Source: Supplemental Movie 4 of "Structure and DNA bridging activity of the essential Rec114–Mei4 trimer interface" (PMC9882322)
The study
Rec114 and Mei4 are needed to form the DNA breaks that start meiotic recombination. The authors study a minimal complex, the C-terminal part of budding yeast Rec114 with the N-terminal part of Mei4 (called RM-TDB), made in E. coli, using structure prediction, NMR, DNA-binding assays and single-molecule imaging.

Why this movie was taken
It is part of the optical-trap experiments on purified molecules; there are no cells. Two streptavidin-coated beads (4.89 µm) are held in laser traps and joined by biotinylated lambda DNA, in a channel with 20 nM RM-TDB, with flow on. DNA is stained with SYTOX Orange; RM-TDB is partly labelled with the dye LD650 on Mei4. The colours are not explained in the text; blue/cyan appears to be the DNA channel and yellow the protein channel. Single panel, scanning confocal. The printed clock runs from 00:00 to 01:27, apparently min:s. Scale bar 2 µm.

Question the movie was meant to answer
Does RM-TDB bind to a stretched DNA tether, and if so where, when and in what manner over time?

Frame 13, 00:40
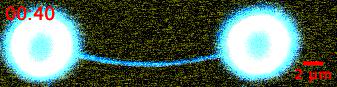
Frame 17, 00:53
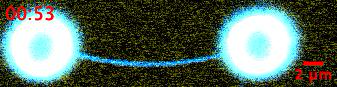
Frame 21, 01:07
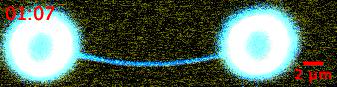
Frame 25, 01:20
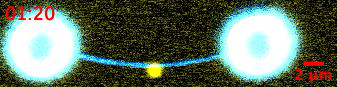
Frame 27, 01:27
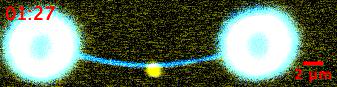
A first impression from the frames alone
One very bright LD650 assembly appears on the DNA within a single scan interval after about 77 s without visible loading. The frames show no LD650 spot at mid-tether at 01:17. A saturated one touches the strand at 01:20 and remains to 01:27, with no faint precursor, coat or second site. RM-TDB would be expected to occupy many equivalent sites on lambda DNA if single complexes bound stably. All-or-none loading suggests that only a multivalent, probably preformed cluster is retained under flow, while single complexes escape or stay below detection. Very fast nucleation and growth within one scan interval, or capture of a nonspecific aggregate, remain possible.

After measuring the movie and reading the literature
Ready-made protein clump suddenly lands on stretched DNA
After 77 seconds with no visible spot, one large bright clump of a yeast meiotic protein appears on a stretched DNA molecule between two scans and stays for the last three; the source paper already reports such events as capture of pre-existing clumps.

The minimal Rec114-Mei4 complex was flowed past a single stretched DNA molecule held between two beads. The reader noted that no protein spot is seen for about 77 s and that a very bright one is then present in a single scan. The pixels confirm this for one event on one tether: the spot is absent in 24 of 24 earlier frames and present in the last 3 of 3. No second site appears.

Some limits come first. Nothing samples the 3 s between scans, the spot is clipped, and no control protein was filmed. Pasted test spots show that a precursor of peak brightness 80 of 255 would have been caught in every frame, while one of 40 would be missed in most. The bright area does not grow, but growth inside the clipped area cannot be measured. A faint, constant red band along the DNA also means that a thin steady layer of protein cannot be excluded.

The DNA channel gives a second line of evidence. The strand beside the spot shifts about 0.9 px downstream in the same scan and stays there, against at most 0.34 px in the other 25 transitions. The simplest reading is drag on a newly attached body. The strand near the beads shifts by about half a pixel too, so I do not claim a purely local bend, and these images cannot say whether any DNA was gathered in.

None of the four other movies repeats the event. One single tether elsewhere stays without a focus or visible growth of signal, and on dangling DNA the spot starts dim and rises three- to fourfold over more than a minute.

Capture of a ready-made clump is the best explanation, at about 0.85, and it is the authors' own. They describe sudden foci citing this movie, maximal when first seen, and infer rare, large pre-existing assemblies that may be nonspecific aggregates. Fig. 5g-h and s10a-c show it, and the journal version gives 4 of 8 trials. The reader's further idea, that multivalent clusters are retained while single complexes escape, is untested here. The only part that I did not find in print is the small tether step, which is expected physics seen once.

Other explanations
1. Nucleation and growth in place within one interval, about 0.1. Against: no precursor above detection, no growth in area, slow growth where growth is seen. For: precursors below peak 80 and everything between scans are invisible, and the display is clipped.
2. Particle lodged nearby without touching DNA, about 0.03. Against: same x and y in 3 of 3 scans under flow and strand displaced at the same scan.
3. Splice, stage or display artefact, about 0.02. Against: background and bead positions are continuous. For: the strand ends also shift by about half a pixel.
Separate question, specific assembly or nonspecific aggregate: cannot be told from any of the 5 movies.
DNA reel-in at landing: not visible, but not excluded. Fitted strand length is 128.0-128.3 px before and 128.2-128.3 after; with beads held, shortening would raise tension and could be masked by added drag. SYTOX under the spot is 1016-1070 before and 823, 924, 1120 after, with no consistent excess.
Frame 10 streak: one raster line, in both colours; particle or glitch, not used.

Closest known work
PMC9882322 (opened, the source): same event, same movie, same interpretation.
PMC10393192 (opened at relevant passages, journal version): the same statement, with four out of eight trials.
What is left as new after these: only the roughly 0.1 um tether step, 1 event.
Search abstracts only, not opened: PMC8299390 (ParB by tweezers and confocal), PMC4725763 (SMC clusters on flow-stretched DNA), PMC11317135 (ParB condensates along one DNA), PMC13168374 (ComEA bridging oligomers); by their abstracts they concern loading, clustering or condensation on DNA, not landing of a ready-made body.

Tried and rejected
Hidden precursor: none above peak 80; not testable below. Second site: none. Growing coat: no trend. Bias of the strand measurement by the spot: 0.0 px. Bead movement: too small to explain the full step, but the strand ends move too, so 'purely local bend' is dropped. My earlier reading that DNA is not reeled in is withdrawn: the fitted length cannot test it. Point-load against spread-load shape: rss 1.00 against 1.26, not decisive. Yellow foci in media-2, -3, -4: none comparable, but the measure is weak where protein overlies bright DNA. Frame 10 streak: ambiguous.

